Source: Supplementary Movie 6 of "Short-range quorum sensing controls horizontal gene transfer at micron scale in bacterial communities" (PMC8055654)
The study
The authors grow mixtures of fluorescently marked Bacillus subtilis strains in microfluidic chambers and use reporters to study communication by secreted peptide signals, including signals used by mobile genetic elements.

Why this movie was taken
It shows donor cells grown with recipient cells. Donors (BFP, shown in cyan) carry only the regulatory part of the conjugative element ICEBs1, including its full RapI-PhrI quorum-sensing system; this is a minimal version used in place of the full element. Recipients (RFP, red) lack ICEBs1. YFP (yellow) reports induction of conjugation in donor cells, not transfer of DNA. The same chamber is shown three times, top to bottom: BFP and RFP; BFP and YFP; YFP alone. Cells grow at 37 °C as a monolayer in a chamber 100 µm × 60 µm × 0.83 µm, open on one side to a channel of flowing medium. The printed clock runs from 0h 0min to 14h 50min. No scale bar is visible.

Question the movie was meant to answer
Which cells turn on the YFP reporter, where and when, and how does this relate to the cells around them?

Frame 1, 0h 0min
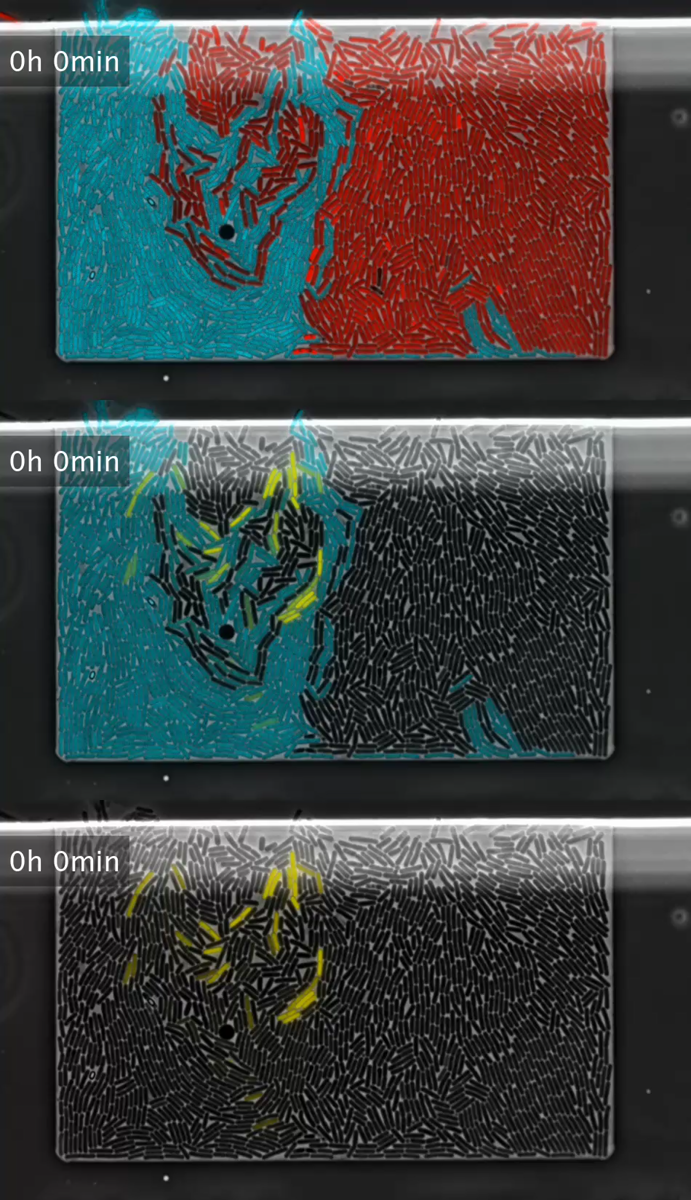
The donors carry a cell-density and neighbour-identity sensor. From other work, RapI promotes activation of ICEBs1 by helping the protease ImmA remove the repressor ImmR, while donors also secrete PhrI, which is processed to a short peptide, imported through the Opp permease and inhibits RapI. Donors crowded by their own kind should therefore stay off. Recipients lack ICEBs1, make no PhrI and probably take some up, so donors among them should sense less peptide and switch on. Here YFP reports that decision only; this minimal element transfers no DNA. The experiment asks how far a donor's neighbourhood reaches in setting its state, as growth pushes cells toward the open channel, where flow can also carry peptide away.

The chamber is already packed, and the response is already patchy. Donors in the solid block along one side are almost all off, whereas the bright YFP cells are mainly donors in thin files threaded between recipients, toward the open side. Contact with recipients is not sufficient, though: many donors bordering the large recipient block, and the small donor group near the back wall, are off. A few dim cells deeper among donors could be weakly induced or diluting earlier YFP; one frame cannot distinguish these.

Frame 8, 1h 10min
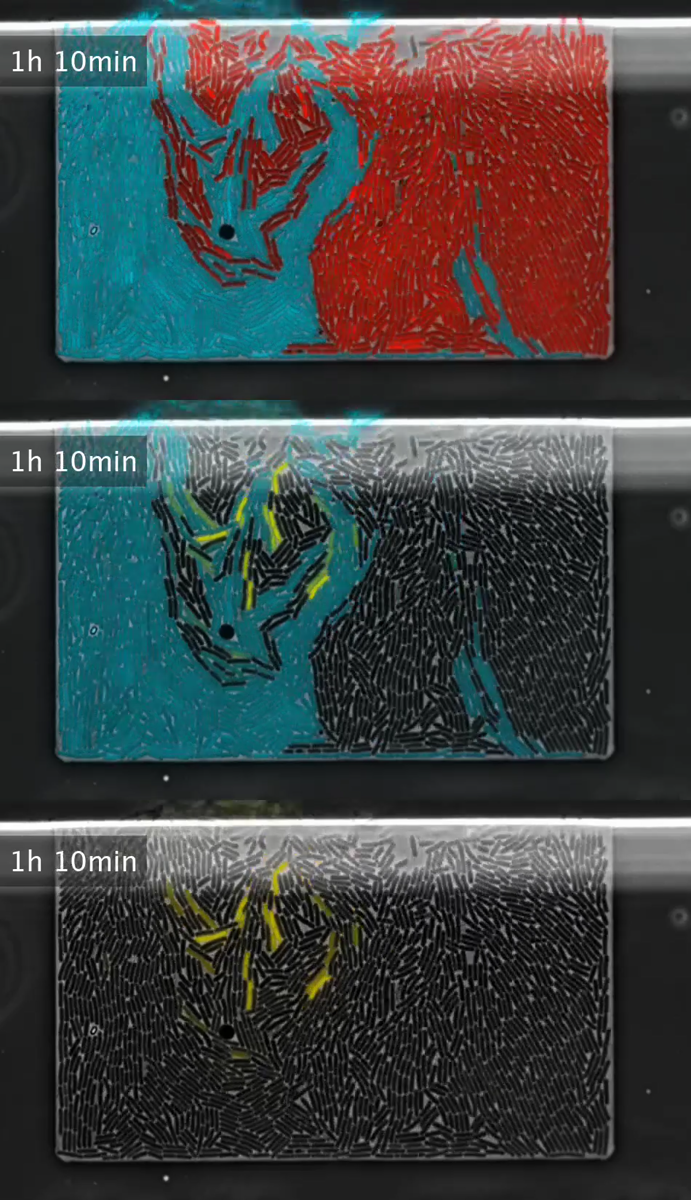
Induction stays tied to place while the cells there turn over. Growth pushes the files toward the channel, and bright donors along the outer edge of the mixed pocket leave through the opening. The donors that follow them there, in a band now several cells wide, are mostly dimmer, as expected if they sense more PhrI from their own kind. Meanwhile a donor in a thin file near the pillar, dim at the start, becomes bright between recipients while elongating, so its total YFP roughly triples in 50 min. That is local activation, probably because RapI escapes inhibition there, and not only older bright cells being carried along.

The solid donor block stays largely off. Two faint donors deep within it do not fade: each gains a little YFP while elongating, then disappears between two frames, the first within 30 min and the second about 30 min later. Dilution by growth cannot act that fast, so they were probably weakly active cells that lysed or were squeezed out of the layer.

The donor group at the back wall now stretches into a narrow file among recipients, yet remains dark. Few donor neighbours may therefore permit induction without guaranteeing it, or the response may lag or be probabilistic.

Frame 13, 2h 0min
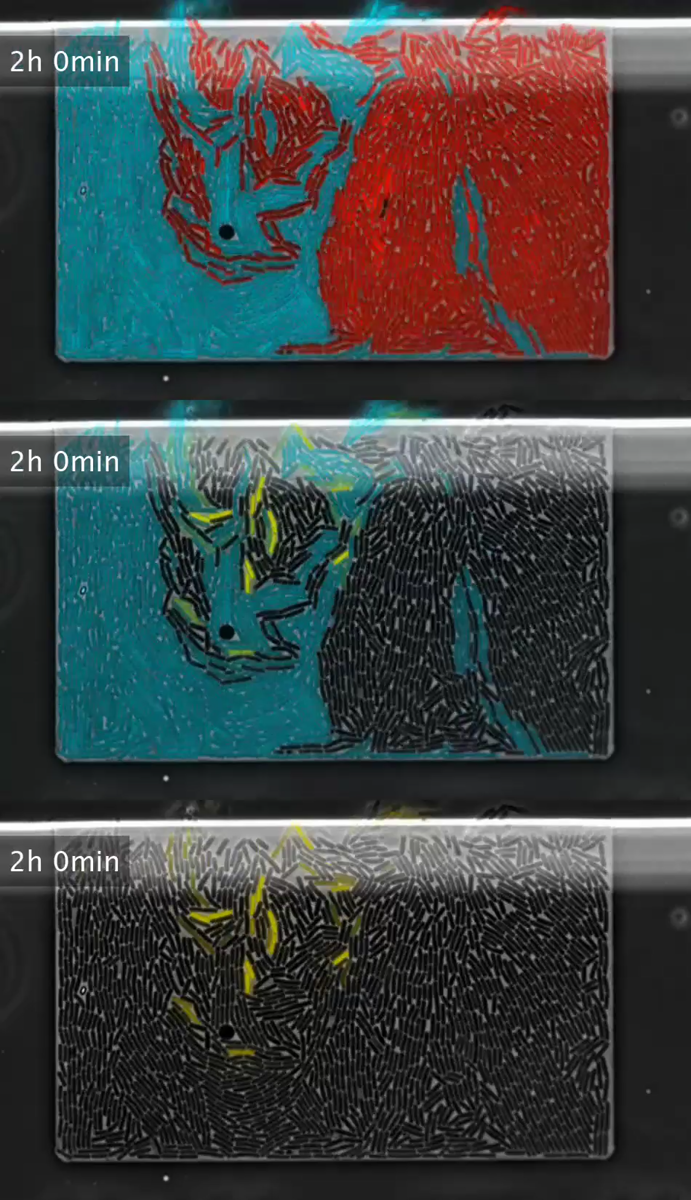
Induction now starts deeper in the mixed pocket, so washout by the channel alone is unlikely to explain it. Two dim donors beside the pillar, more than halfway to the back wall and bordered by files of recipients, brighten steadily in place. They are being induced there, not carried in already bright. RapI probably escapes PhrI inhibition because neighbouring recipients add no peptide and may take some up.

The complementary case is the donor band on the far side of the pocket, which folds into a compact clump at the opening. Most of its cells stay dim despite lying close to the flow, and the brighter ones sit mainly at its margins. Donor crowding seems to outweigh exposure to the channel, although YFP lags the regulatory decision.

Bright donors in the central files stay bright as they are pushed outward, from continued induction or stable YFP. The solid donor block stays largely off, and the narrow back-wall file is still dark, an unexplained exception.

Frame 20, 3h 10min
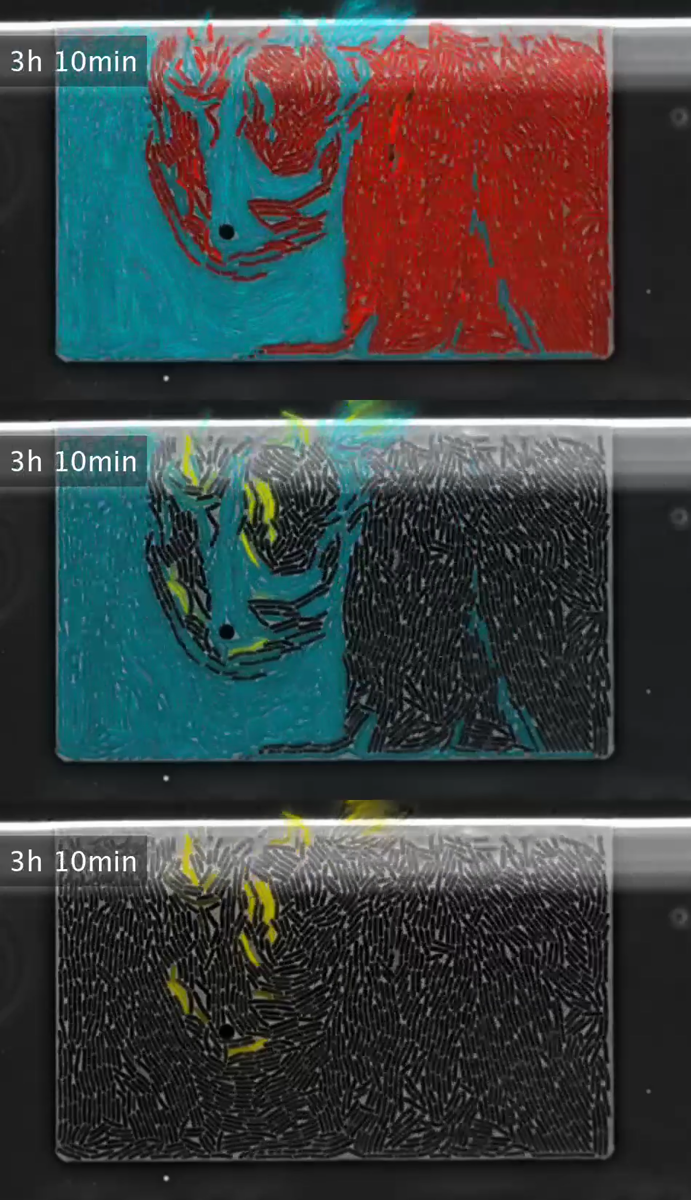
Donors already switched on keep making YFP as they grow, so induction is sustained. The two donors beside the pillar elongate without dimming, and their total YFP roughly doubles, although growth alone would dilute it. In the central file, bright cells extend into a small cluster without obvious dimming, which favours continued expression over mere carry-over of old protein. Related cells probably stay on together because they share recipient-rich, PhrI-poor surroundings, though inherited regulators could contribute.

A faint new signal appears in a donor edging a recipient clump near the pillar, suggesting that a new cell is being recruited at the interface. Meanwhile the donor clump at the opening is swept out with its bright marginal cells, and the donors replacing it beside the large recipient block remain largely off.

The back-wall file thins to scattered donors among recipients and stays dark. Its leading cells travel quickly toward the channel, so they may leave before YFP accumulates, but this is a guess.

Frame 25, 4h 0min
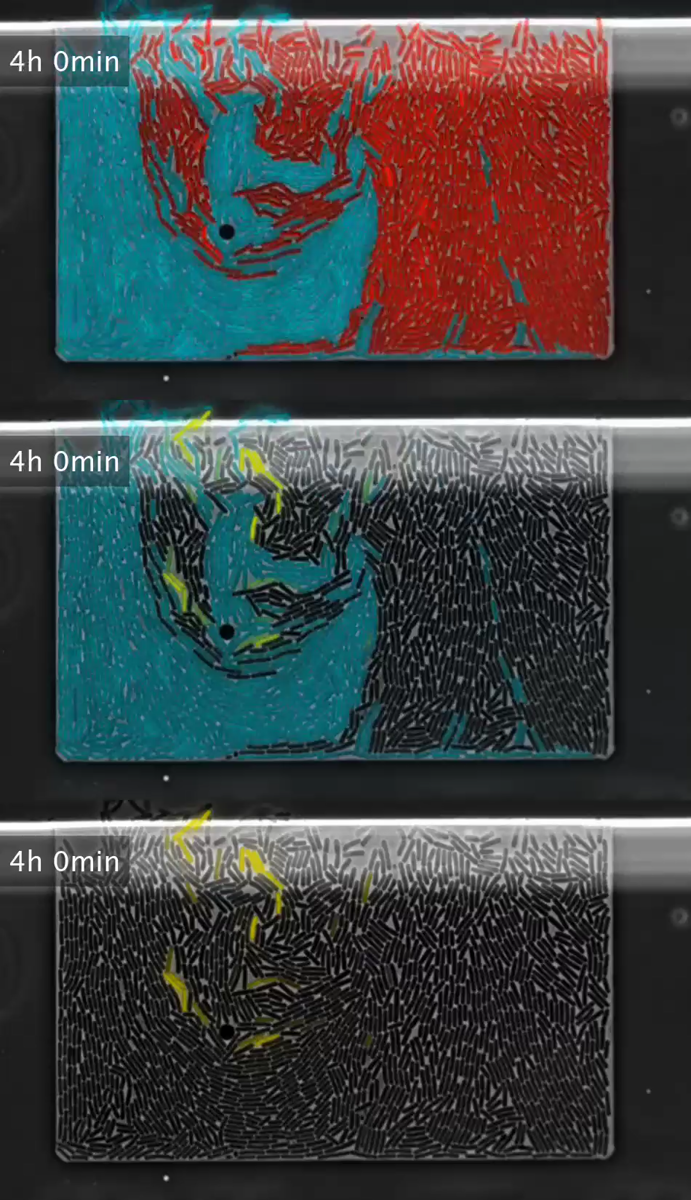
Donor induction is beginning to appear beyond the pocket, at the edge of the large recipient block. In the narrow donor file between pocket and block, a YFP signal emerges about halfway through the interval and strengthens as that donor is carried close to the opening, so it is a real if early response. Farther back, where the solid donor mass bulges into recipients, a second signal appears only at the end and is too dim to rule out a transient. The donor edging the pocket's recipient clump is still only moderately bright, but it lengthens from about 4 to 8 µm while its total YFP about doubles. An interface therefore seems to give a slow, graded response.

Beside the pillar, the bright donors elongate into a longer file between recipients and keep their YFP, supporting sustained expression. In the central file, the outermost bright cells leave through the opening. Those remaining stay bright although the donor column beside them has widened. Either recipients on the other side still keep PhrI low, or stable YFP is outlasting renewed inhibition. The donor interior and back-wall streaks remain dark.

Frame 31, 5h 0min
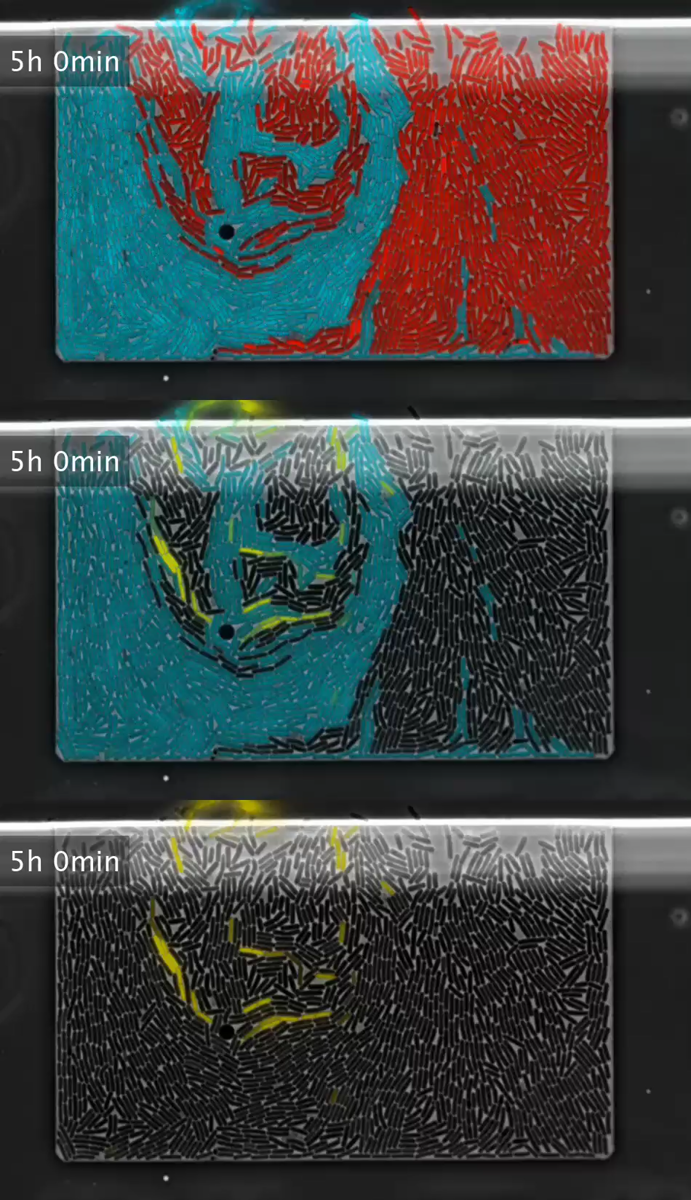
Donors lining the pocket's recipient clumps are now committing to induction, so the weak signals noted earlier at those edges were early activation rather than flicker. The donor edging the inner clump brightens steadily, and the file beside the pillar lengthens into an arc of bright cells between recipients. On the pocket's opposite flank, another file grows into a nearly continuous bright streak. Growth with undiminished YFP implies that expression continues, probably because RapI stays free of PhrI there. Over the last 10 min every measurable donor brightens together, so part of that final step is an imaging change.

Crowding shows the reverse. The bright central file leaves through the opening, and the wide donor column behind it stays mostly off. The solid donor mass also pushes a band between the pocket and the large recipient block out to the channel; it is dark apart from a donor at its recipient-facing edge, which turns from dim to bright over the last 20 min. The responding donor near the opening has already been exported, but another, in a narrow file beside the pocket's outer recipient clump, goes from barely visible to bright as it moves outward.

Donor streaks from the back wall remain dark among recipients, so recipient neighbours alone still do not guarantee induction.

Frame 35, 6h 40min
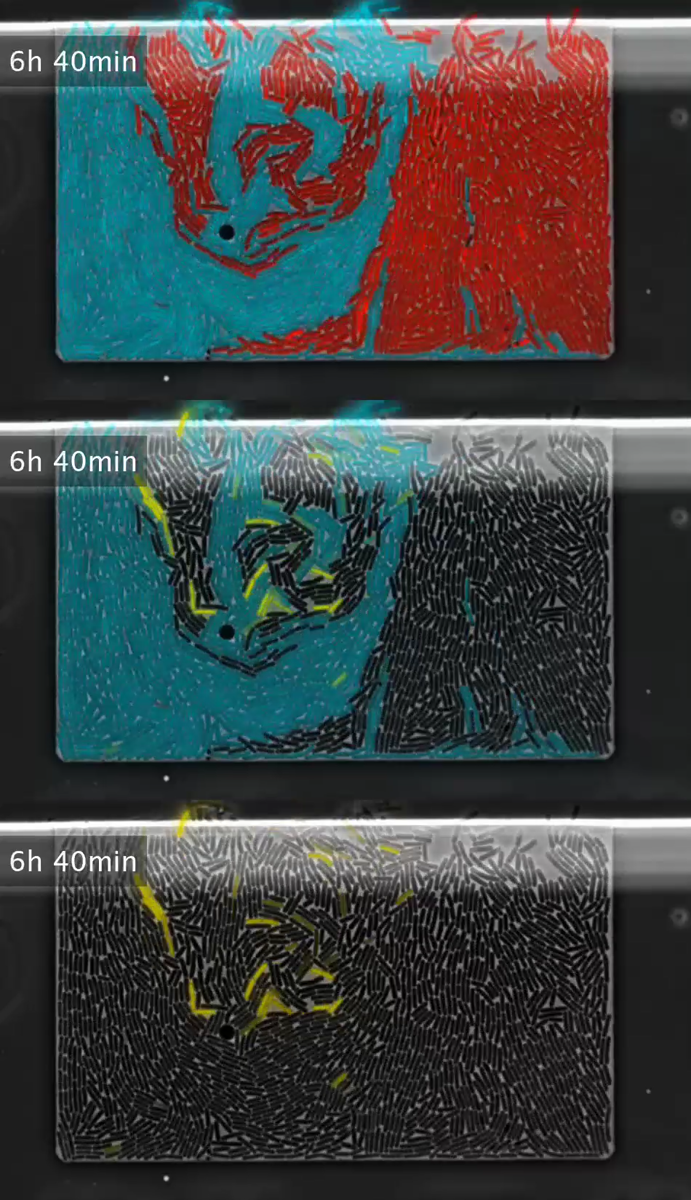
The induced donors beside the pillar are becoming a small cluster without switching off. Their bright file buckles between recipient clumps and fills out into a wedge, probably through growth and division. Every donor in it still carries YFP, so a few induced siblings side by side apparently do not restore enough PhrI to silence RapI, though stable YFP could hide recent shut-off. Faint signals also appear in donors edging the inner recipient clumps, suggesting further recruitment.

The streak on the opposite flank stretches and breaks as growth carries it toward the opening. The broad donor band spilling out in front of the large recipient block stays mostly dark.

One dim donor inside the solid mass, about 3 µm from the nearest recipient, more than triples its YFP in 40 min, so it is actively expressing the reporter. Peptide may fall below threshold slightly behind the interface, or induction may be stochastic. A third possibility is DNA damage, which from other work activates ICEBs1 independently of RapI (PMC4595007) and would ignore PhrI.

The printed clock reads one hour high whenever its minutes are 30 or more; movement is continuous, and this interval is 40 min.

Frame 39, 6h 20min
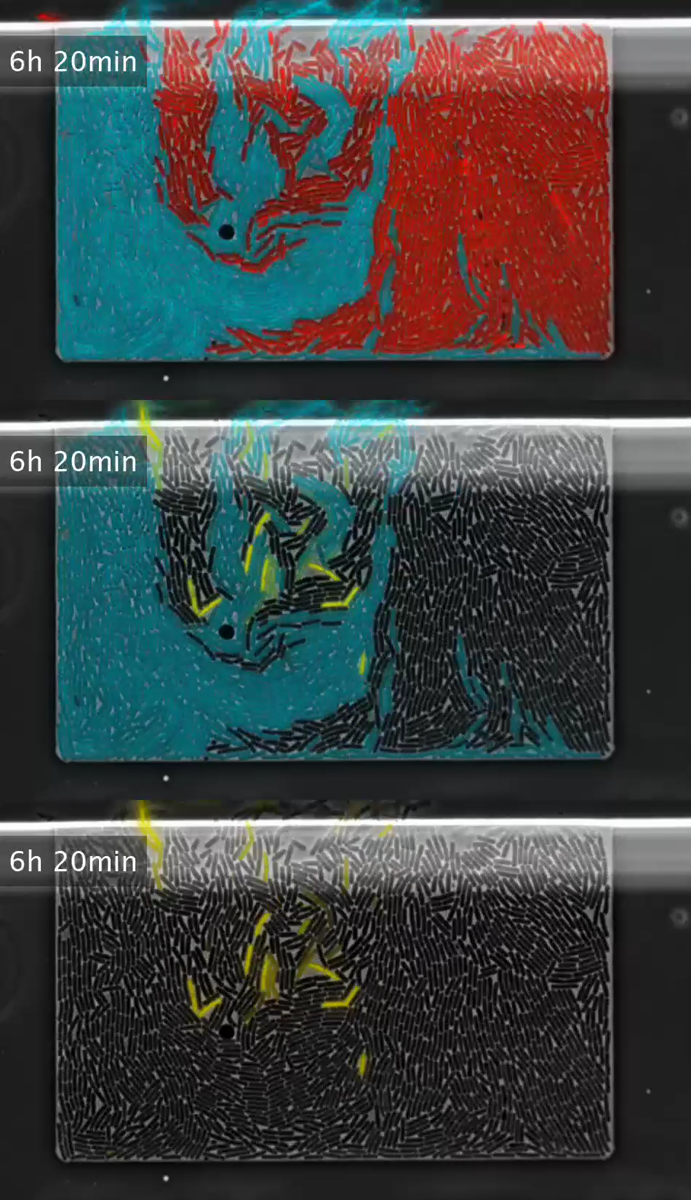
The induced state is persisting in donors as growth rearranges them, with a gradient inside the small clusters. Beside the pillar, the wedge stretches toward the opening. Its recipient-facing file stays bright while the core is dimmer, and a second small donor wedge nearby has the same bright margin. The core may be regaining PhrI from siblings, or those cells may simply have switched on later.

The donor just inside the solid mass brightens further as it is carried to the recipient border. It began brightening before it got there, so the response need not wait for direct contact. Another weak responder lies at the back wall, more than 15 µm from any recipient: it brightens slowly until about 6h 0min, then vanishes within one frame, leaving only a speck. That is too fast for dilution, so the cell probably lysed, and neighbouring recipients cannot explain why it had switched on.

The flank streak is largely flushed out, and the thin donor files within the large recipient block remain dark. The clock's hour error makes this interval about 40 min.

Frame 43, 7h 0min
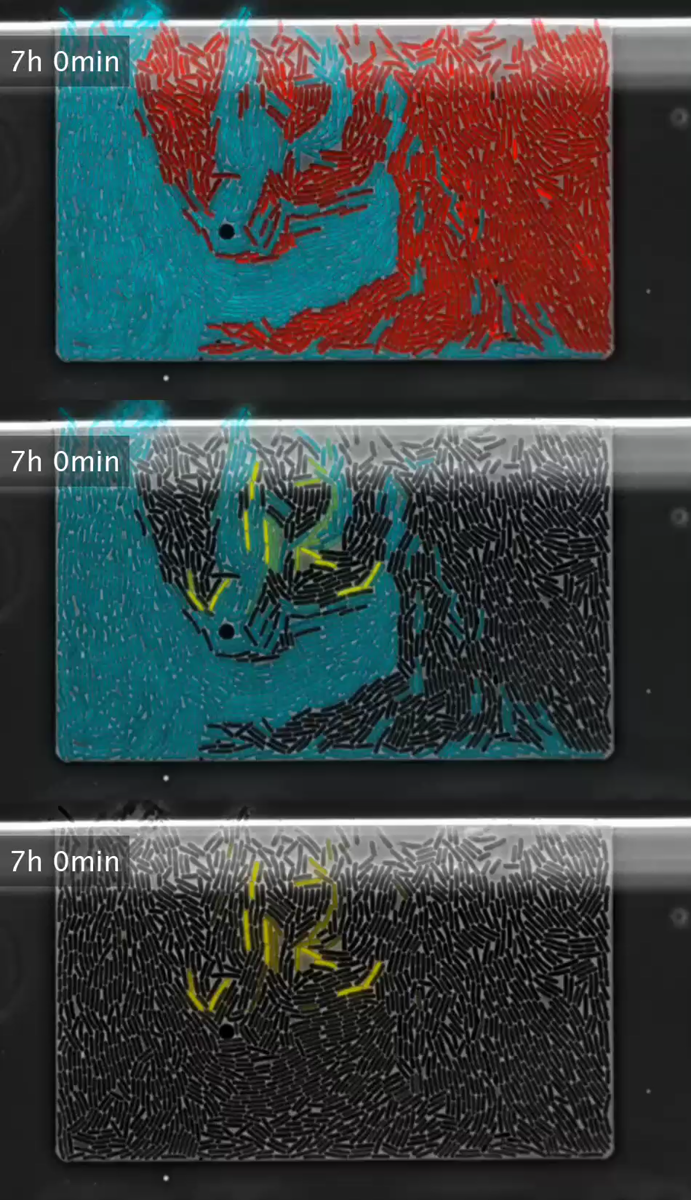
Donors facing the pocket's recipients keep expressing YFP, and recruitment continues along that margin. The pair beside the pillar stays bright, while a file curving around the inner recipient clump lengthens and gains modest YFP. The donor column immediately behind it stays mostly off, consistent with PhrI from siblings silencing RapI within a few cells.

The bright donor just inside the solid mass reaches the recipient border, widens, then vanishes within one frame interval. Switching off and diluting YFP cannot act that fast, and it leaves a thin pale remnant with a trace of YFP between neighbours that are still in place, so it probably lysed. A failing cell, for example one with DNA damage, is weaker evidence for PhrI-controlled induction without contact.

The donor streaks in the large recipient block break into small groups and single cells, still dark. If recipient surroundings suffice, these should light up, unless they leave first.

The clock again shows an extra hour for half-hour-and-later frames; the interval is 40 min.

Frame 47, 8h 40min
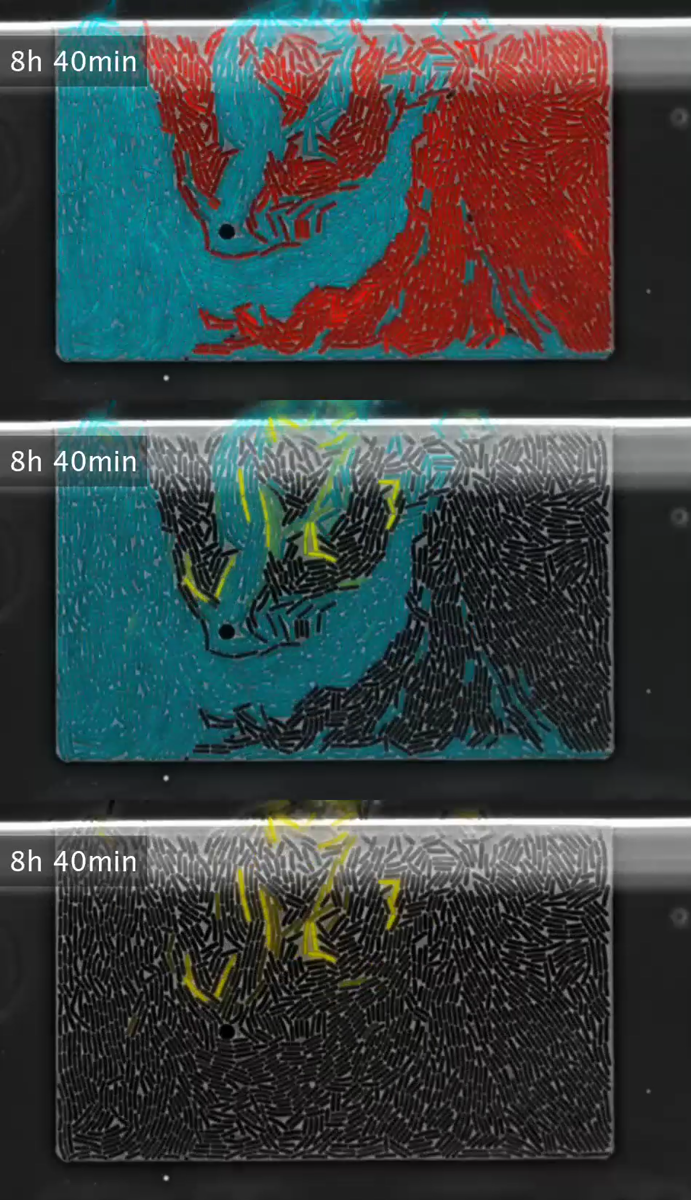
Induction follows the donor–recipient margin as growth drags cells along it, and the vacated margin is beginning to recruit again. The bright donor file beneath the pocket's inner recipient clump slides up that clump's flank, lengthens, then buckles near the opening without clearly dimming. Behind it, a donor newly pressed against the same clump gains faint YFP, while the solid donor band pushing toward the channel beside it stays dark. RapI is probably released only in the outermost donors.

In the central wedges, recipient-facing files remain brighter than the cells beside them. That contrast has lasted since 6h 20min, so PhrI from siblings now looks likelier than merely later activation of the core, although cells are being replaced. Bright donors ahead of these wedges escape into the channel.

The dark donors scattered through the large recipient block have mostly been swept outward. They leave without clear YFP, so the test is inconclusive: absent induction and too little time remain possible.

The clock repeats its hour error; this interval is about 40 min.

